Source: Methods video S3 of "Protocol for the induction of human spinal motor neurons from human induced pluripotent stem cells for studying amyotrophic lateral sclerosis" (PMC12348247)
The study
A protocol in which human induced pluripotent stem cells are pretreated with three small molecules (SB431542, dorsomorphin, CHIR99021), then dissociated and infected with Sendai virus carrying the transcription factors Lhx3, Ngn2 and Isl1, to make spinal lower motor neurons for ALS research. Cultures are followed by live imaging.

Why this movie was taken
It is a representative phase-contrast recording for the neurite analysis; a GFP recording for the same analysis is a separate video. For this assay cells are seeded at 1 million per well in coated 12-well plates with virus that also encodes EGFP. One grey panel, phase contrast only, no fluorescent marker. BioStation CT, 10x objective; the protocol gives one image per 12 h, within a section labelled days 11-21, with medium changes during the culture. No clock or scale bar is visible in the first and last frames. The cell line (201B7 control or A3411, TARDBP M337V) is not stated. The video number is inferred from file order and the phase-contrast appearance.

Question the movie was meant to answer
How do the cells, their neurites and their arrangement in the field change, if at all, over the recording?

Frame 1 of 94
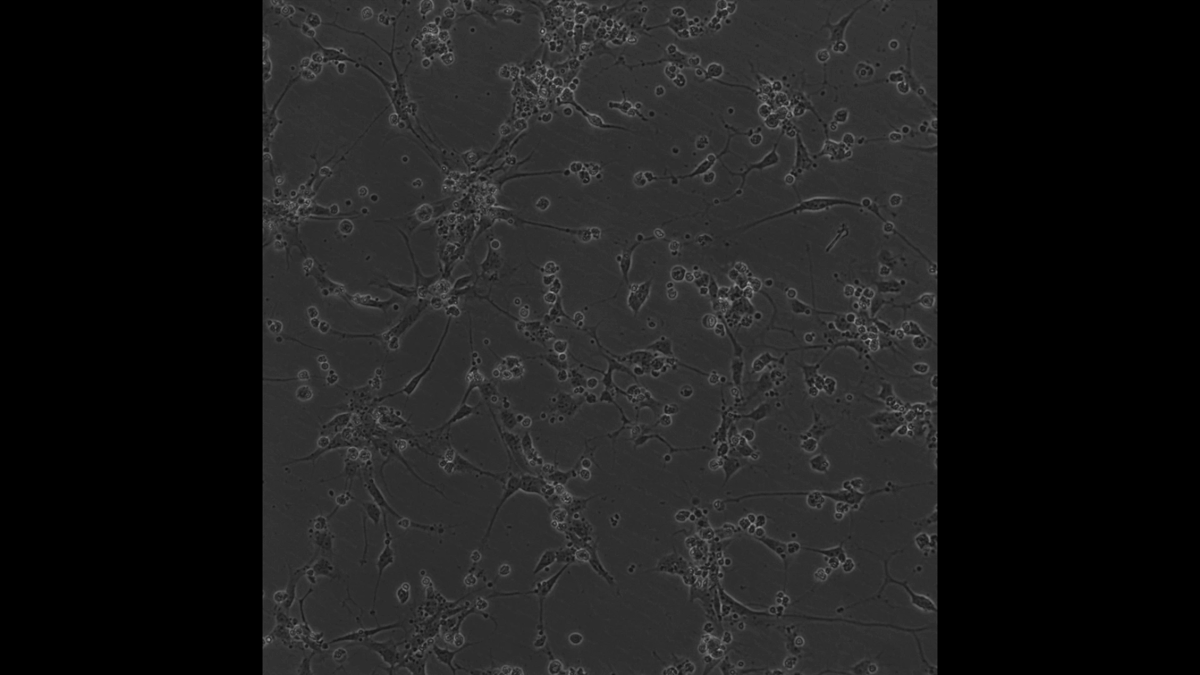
These cells come from human iPS cells being pushed directly toward a spinal motor neuron fate. Ngn2 drives neuronal commitment and cell-cycle exit, while Lhx3 and Isl1 together select the motor neuron programme; the small-molecule pretreatment, which blocks TGF-β/BMP signalling and activates Wnt signalling, primes the cells for it. From other work, young neurons then extend processes by actin-driven growth cones backed by microtubules, and adhesion and tension along neurites can draw cell bodies into clusters. The recording asks whether these neurites extend, persist or retract, and how the cells rearrange, properties that matter in ALS, where motor axons degenerate.

The culture has already begun to take neuronal form. Many cells have spindle-shaped or multipolar bodies with long, tapering processes, and some processes span the gaps between neighbouring groups. Cells sit in loose clusters, and in the close-up several processes radiate from one clump and link it to others, an early network with much bare substrate between. Numerous rounded, phase-bright cells lie on the clumps and alone; these are probably poorly attached, dying or dead cells, common after dissociation and infection. Flatter, broader cells may be incompletely converted. Phase contrast shows shape only, so motor neuron identity and synaptic contact remain unproven.

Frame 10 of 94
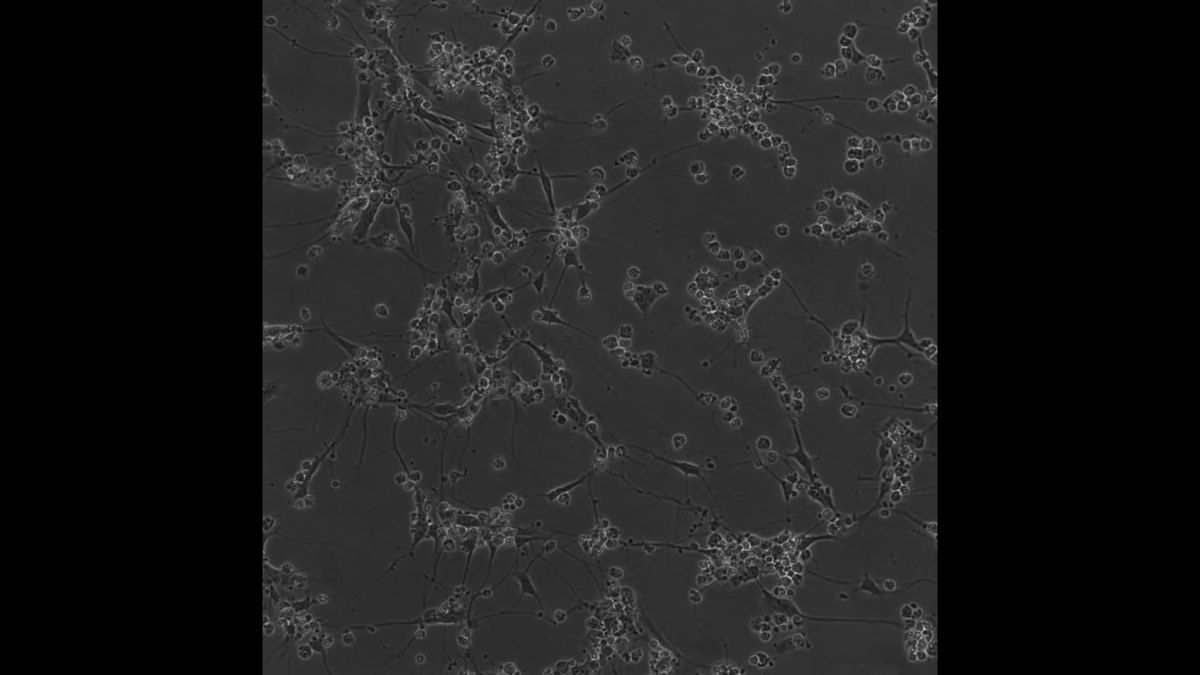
The young neurons are reorganising from a loose scatter into clusters joined by neurites. Two image changes separate these frames, probably about a day at the stated 12 h spacing; stillness between them is repeated images, not cells at rest. Many scattered spindle-shaped and flat cells have given way to compact groups of rounded, phase-bright cells, with long, thin processes running between groups, some straight as if taut. In the lower field, cells first form a nearly continuous band, which then separates into clumps bridged by processes, so the arrangement is still shifting.

Probably cell-cell adhesion and tension along neurites draw cells together where they grip the coating weakly, as proposed for other neuronal cultures (PMC3222678). Most cells cannot be traced across such gaps. The rounded cells persist in clusters and in strings along processes, so death alone does not explain them, yet they are not clearly neurons either: in the companion EGFP recording of this field, most show no clear reporter, and the bright signal belongs mainly to larger, process-bearing cells. The rounded ones may be unconverted, weakly expressing or dying cells held together with the neurons. In an earlier Sendai protocol only 6.2% of cells were neurons at day 14 (PMC5363292); the yield here is not measured.

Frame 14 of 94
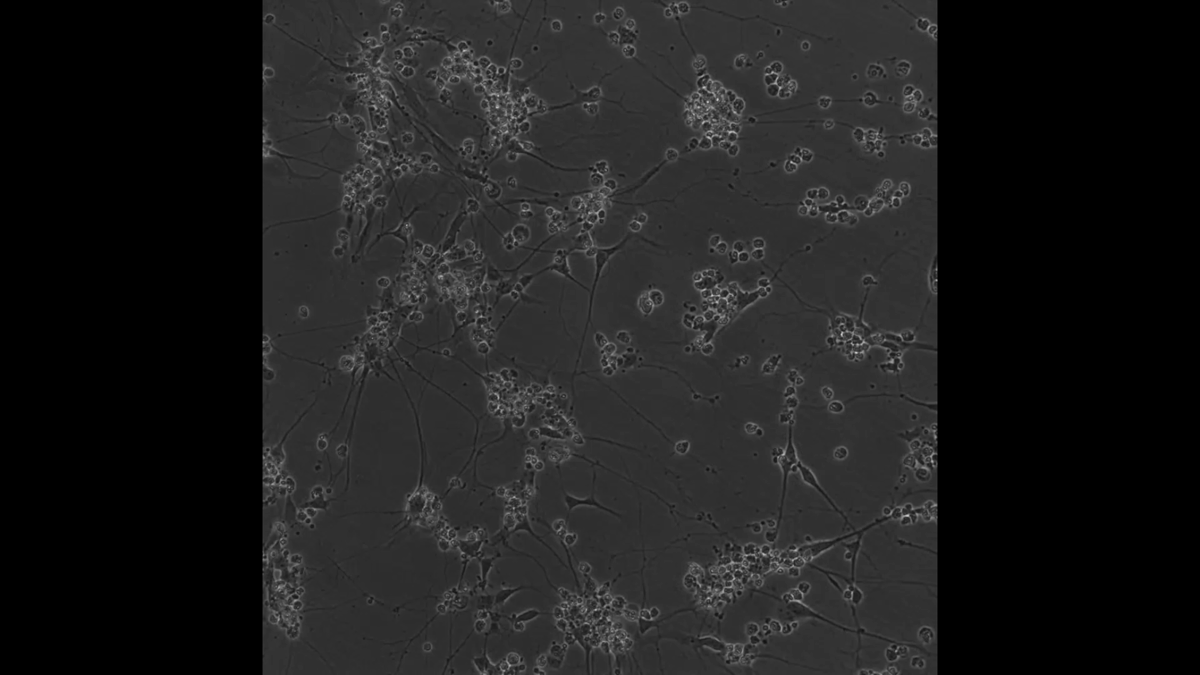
The neurons are tightening their clusters while extending and rerouting the neurites between them, all within one image change, about 12 h at the stated spacing. The upper right-of-centre group, loose with trailing arms of cells, has become a compact ball still tethered by processes. On the left, cell bodies regroup into denser clumps, and several long, smooth processes now join one clump to the groups below. A multipolar cell near the centre carries a long descending process. Links are also lost: the straight bridge to the large lower-right cluster is gone, while a thick process now leaves that cluster's other side.

Several right-hand clusters stay almost in place, so a field shift cannot explain this step. The thickest of the long left-hand processes is probably not new: the companion EGFP recording of this field shows a bright soma in the lower group already sending a shorter process upward before this step. It has lengthened as the upper clump moved away, so this neurite was probably stretched, or grew while pulled, rather than sent down from the clump. For the finer processes, new outgrowth and stretching cannot be separated at this interval. Probably soma adhesion and neurite tension compact the groups while unstable links retract or detach.

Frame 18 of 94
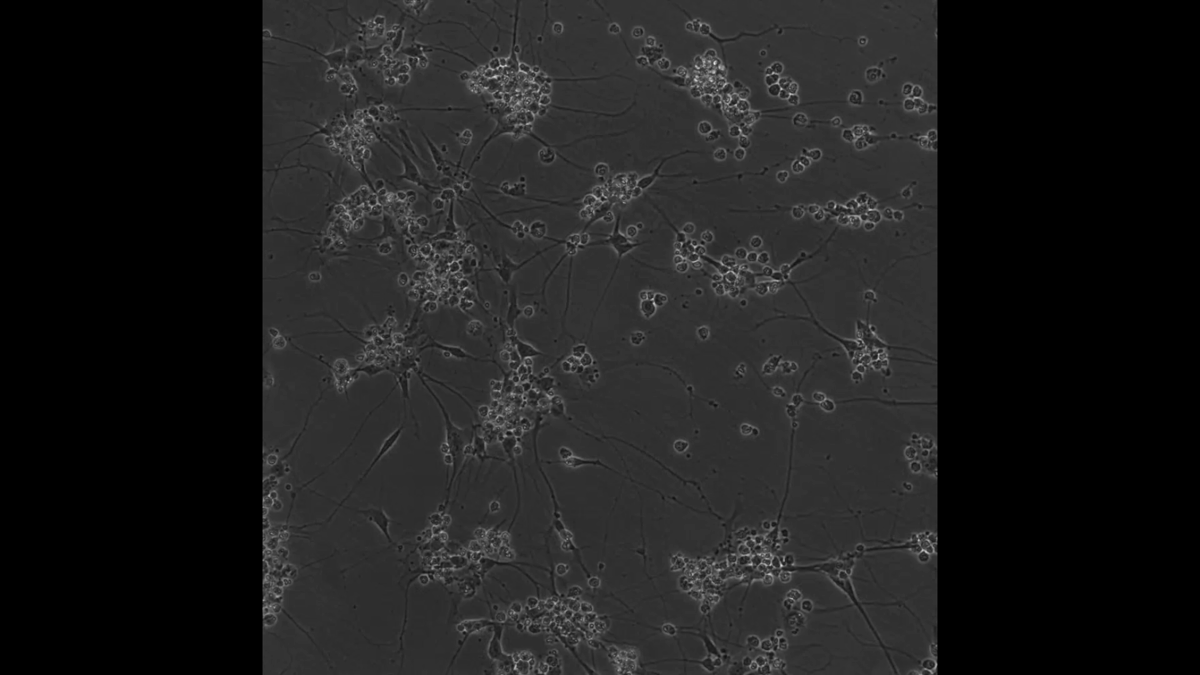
The neurons keep remodelling the network, and clustering proves reversible. At the top, left of centre, a loose arc of cells has rounded up into a dense ball with several fine processes fanning from one side. Its neighbour, the ball formed in the previous step, has drawn out into an elongated group, so my earlier "tightening" was not a one-way process.

Links change with it. The thick bridge from that ball to the central clump is gone, and a spindle-shaped cell at the clump's edge now carries a branched process on that side; the bridge probably detached or retracted. The group to the right has spread sideways, and a process now joins it to the central clump. The central multipolar cell has become more star-shaped but keeps its long descending process, so some neurites outlast the rearrangement.

Isolated cells nearby barely move, pointing to local forces. Probably somata adhere to one another and are pulled by whichever neurites hold, so losing one tether lets a cluster change shape.

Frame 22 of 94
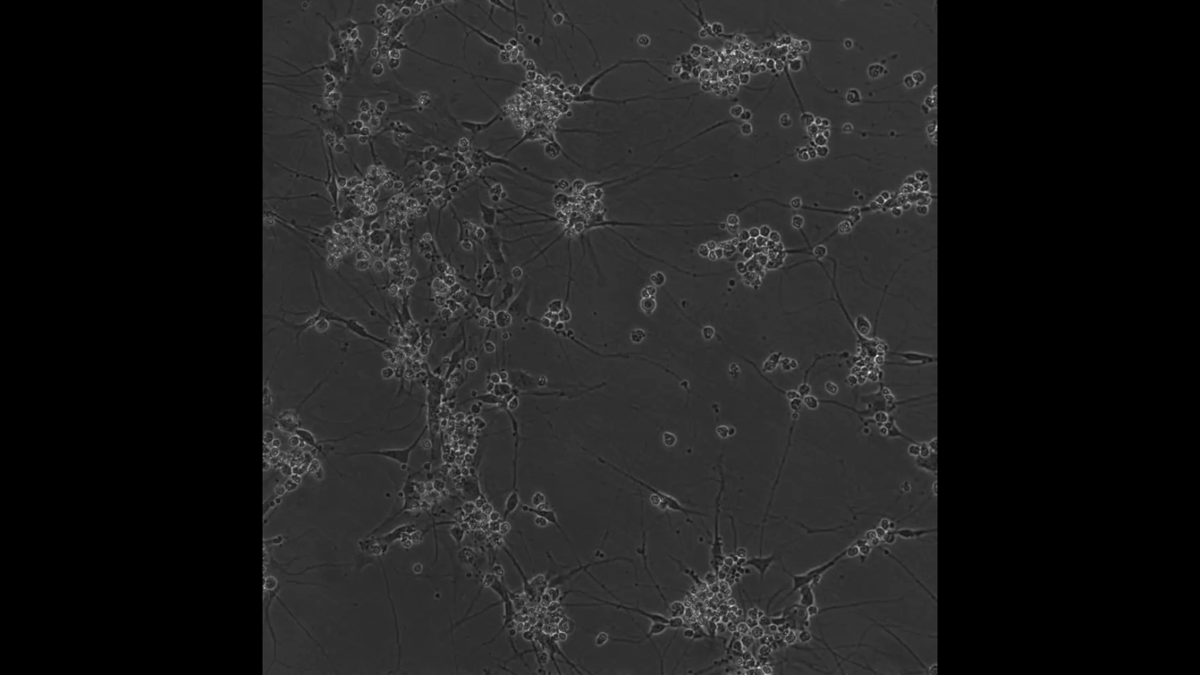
The neurons are pulling some groups into compact, neurite-radiating clusters while others loosen, within about 12 h at the stated spacing. The central clump has rounded into a ball with fine processes fanning out, mostly below and to the sides; one runs far to the right. The multipolar cell beside it is no longer distinct. It may have been drawn into the ball or moved away, so its persistence seen earlier was temporary. The group to the right has also gathered up, still tethered to its neighbours.

On the left, discrete clumps have become a ragged column, with broad, flat cells showing among them, and the large clump below the centre has left its position. Its somata probably joined the column, though detachment is possible.

Isolated cells nearby hold their places, and a long vertical neurite on the right persists although its lower end has shifted with the displaced lower cluster. That is consistent with neurites transmitting tension between anchored clusters, but force is not measured here.

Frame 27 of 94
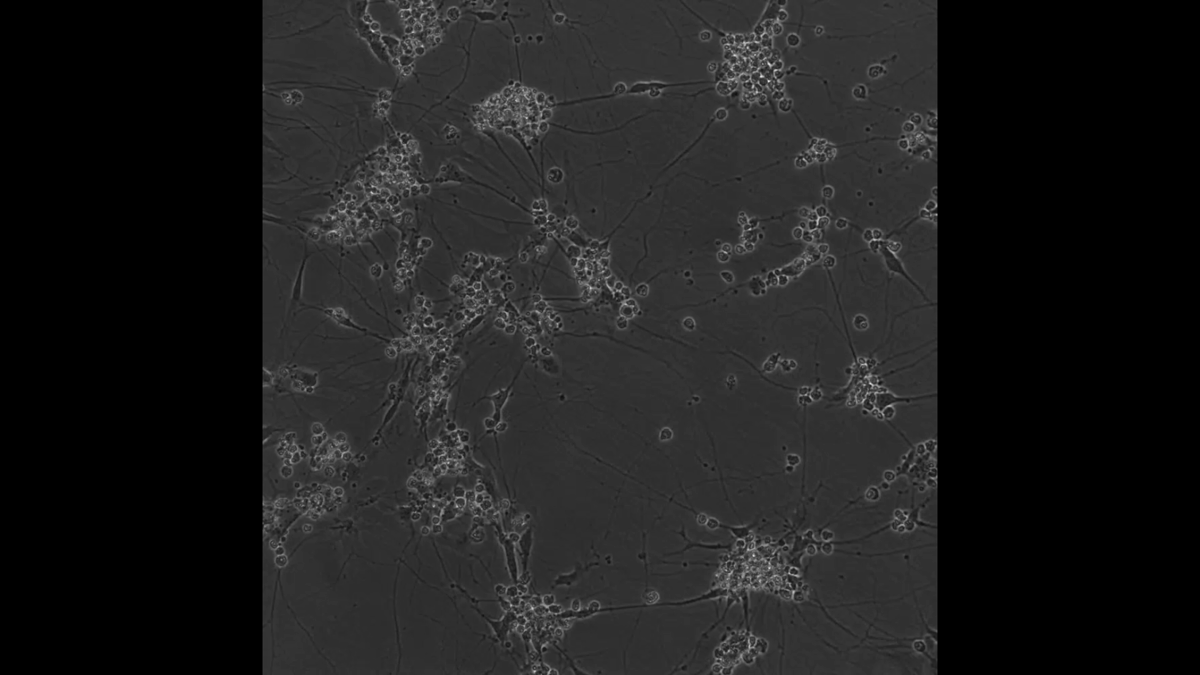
The neurons are consolidating into fewer, denser clusters joined by straighter, cable-like bridges, while other clusters come apart, all within about 12 h. The elongated upper-right group has rounded up. A curved process that reached toward it from the ball to its left has given way to a straight bridge, with a spindle-shaped cell body lying along it. The lower-right group has also compacted, leaving a separate clump below, and a thick, straight process now ties it to its neighbour.

The central ball, by contrast, has been drawn into a diagonal chain with much of its neurite fan gone, so its compaction was temporary. Neurites from the upper ball and the left-hand clump converge on the chain's upper end, so unequal pulling probably stretched it. The cluster to its right has broken into strings of cells.

Neurite growth continues alongside this. In the companion EGFP recording of the same field, the detected length of labelled neurites rises by about a fifth over this step, as fine branches spread over open substrate away from the moving clusters; stretching between clusters alone would not readily produce those.

On the left, the ragged column has parted into clumps, and the flat cells there are no longer evident; they may have detached, moved or been covered. Isolated cells nearby hold their places, again favouring local forces over field drift.

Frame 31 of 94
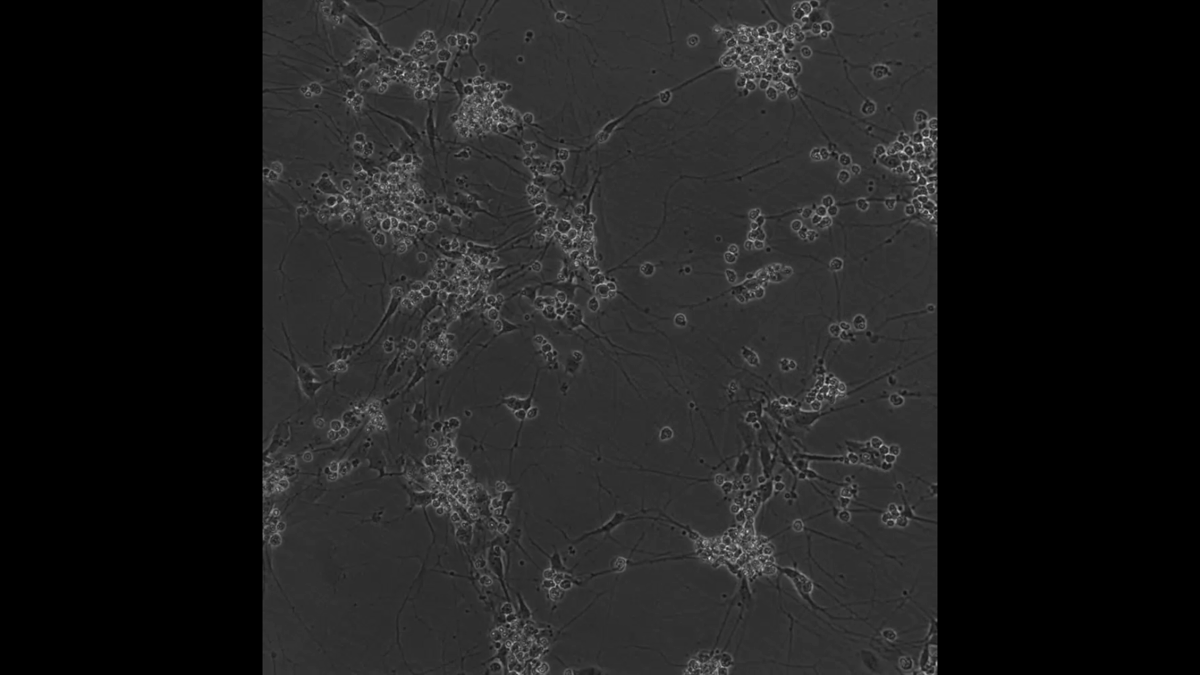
The neurons are redistributing between clusters again, gathering on the left while the lower-right hub unravels, all within one image change of about 12 h. That hub has shrunk, and a column of cells with thick, dark processes now stretches from it toward the displaced group above. Probably those neurites pulled somata out of the hub, though cells could also have migrated along them or detached. My earlier "consolidating" was premature for this cluster.

On the left, loose strings have drawn into a denser clump, now joined to the central chain by several roughly parallel neurites, as expected if processes bundle. The chain itself persists. The straight bridge from the upper-right ball now bends at its spindle-shaped cell, which has shifted toward the chain, suggesting a change in where it is anchored or pulled.

A large cluster has appeared at the right edge, probably partly by moving into view. A solitary cell near the centre stays put, so the whole field has not drifted.

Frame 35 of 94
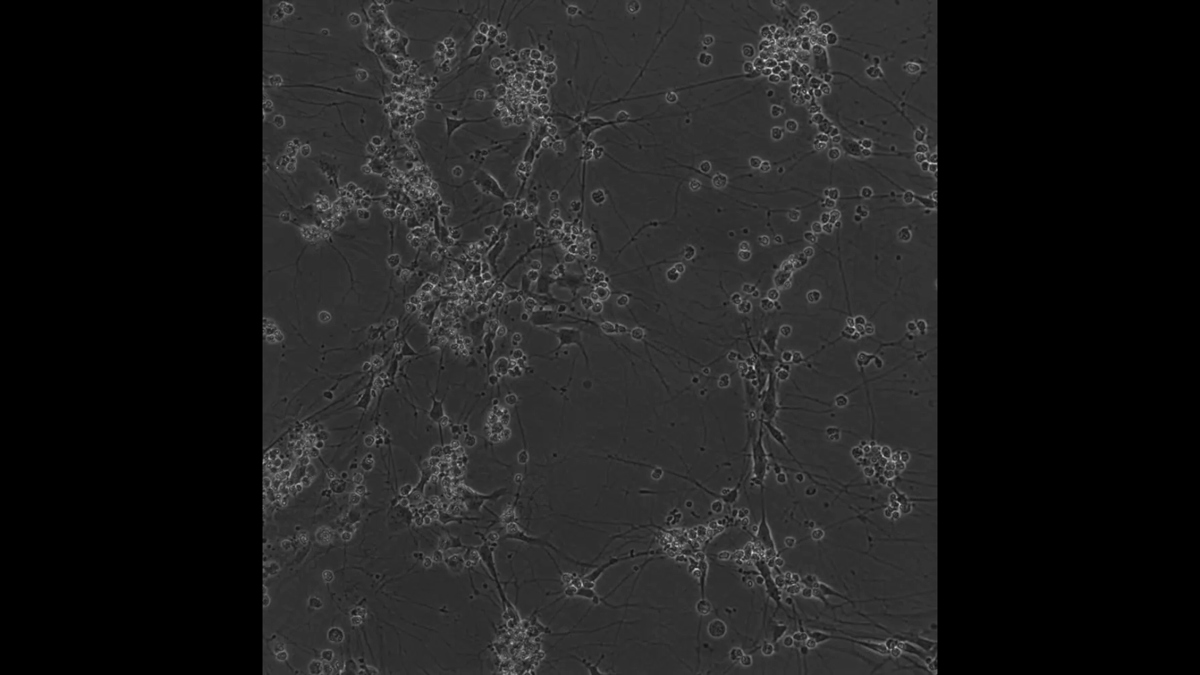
The neurons are pulling their clusters out into chains, within one image change of about 12 h. On the left, the dense clump has split: most of its somata now form a ragged column joining the groups above and below it, and a smaller knot with neurites fanning onto bare substrate lies to one side. My earlier "gathering on the left" was therefore short-lived. The lower-right hub has broken into two small groups, and the cells above it now form a long vertical file of spindle-shaped bodies linked by thick processes. Probably cells moved along neurite bundles or were drawn out by them.

Where the bent bridge met the central chain, a multipolar cell now sends processes in several directions, including a straight one to the upper-right ball; it may be the former spindle-shaped cell, newly anchored.

The right-edge cluster has mostly gone, dispersed or out of view. More single rounded cells lie scattered, probably shed from clusters or displaced by a medium change; some may be dying. The bottom clump barely moves, so the field has not simply shifted.

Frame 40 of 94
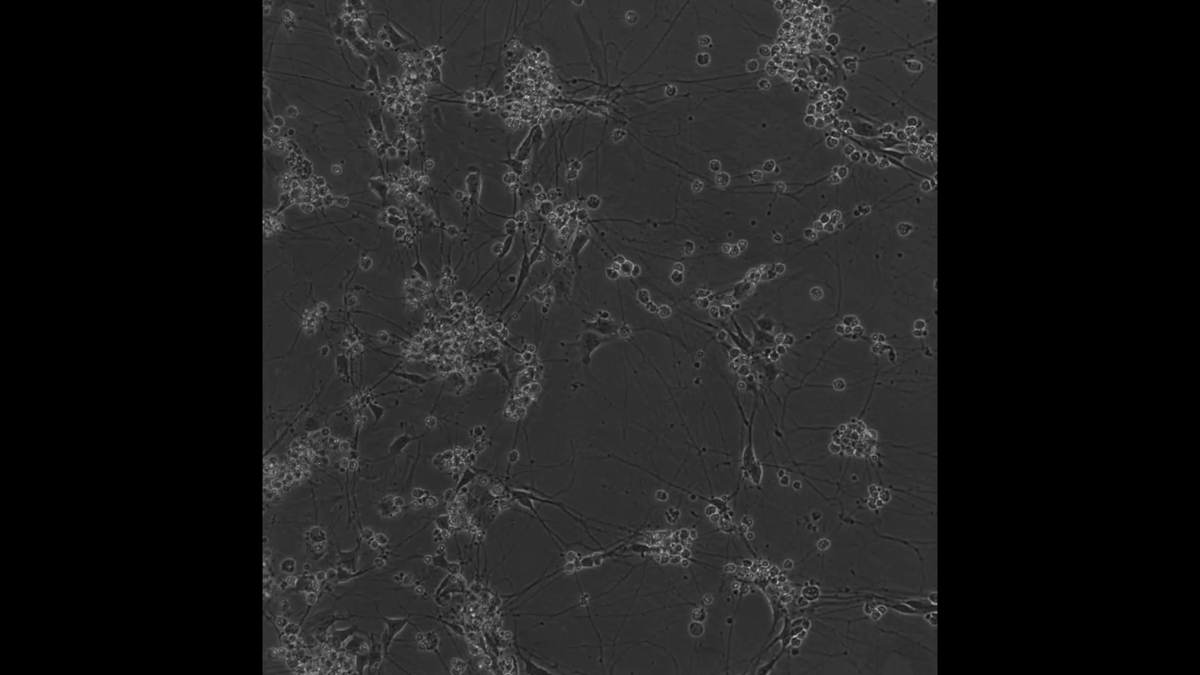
The neurons on the left are drawing part of their chain back into a compact hub, within one image change of about 12 h. The ragged column has thinned into loose clumps, while its lower mass has condensed and shifted down. Neurites and spindle-shaped cells now fan from this hub, several as near-parallel strands toward the groups above, so the chains were another passing arrangement. Probably soma adhesion and neurite tension gather the cells while stretched links hold the clumps together.

Between the groups, fine neurites now cover bare substrate more densely, and the companion EGFP recording of this field shows labelled neurites at their greatest extent so far, so outgrowth has continued through the reshuffling of clusters.

At the top, the cluster left of centre has tightened and gained a thick, straight bundle to its left neighbour. The multipolar cell beside it is no longer distinct, yet neurites still converge there and reach the upper-right ball: the route outlasts the cell's visible shape, so I cannot say it was a stable anchor.

On the right, the vertical file has shortened, with a spindle-shaped cell at its lower end and a weakened link below, suggesting retraction or detachment. Several isolated cells nearby hold still, ruling out simple field drift.

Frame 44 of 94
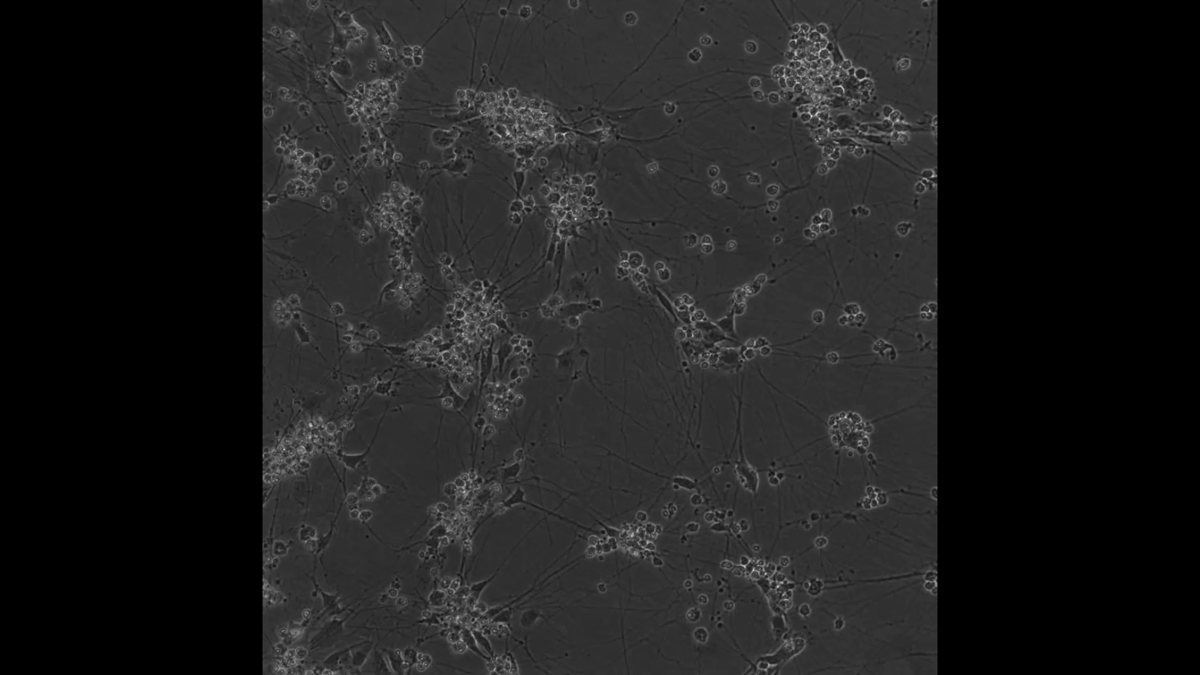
The neurons are contracting several groups into denser clusters while the links between them stretch or are replaced, again within one image change of about 12 h. The upper cluster left of centre has absorbed the cells strung along its left bundle and become an oblong, and that bundle now appears as several thinner strands. Its left neighbour has also compacted. The lower-centre group has pulled in its spindle-shaped tail and become a ball, tied by a straight process to a star-shaped cell.

The left hub survives but is drawn out vertically. The spindle-shaped cells that lay between it and the central clump are gone from there, leaving fine neurites; probably their bodies moved into either cluster.

On the right, a loose group has shifted toward the centre, with a new bridge of spindle-shaped cells. The cell trailing below stays put while its process, now longer and thinner, still reaches the group. This favours passive stretching over the retraction I suggested for that file. Tension is inferred, not measured.

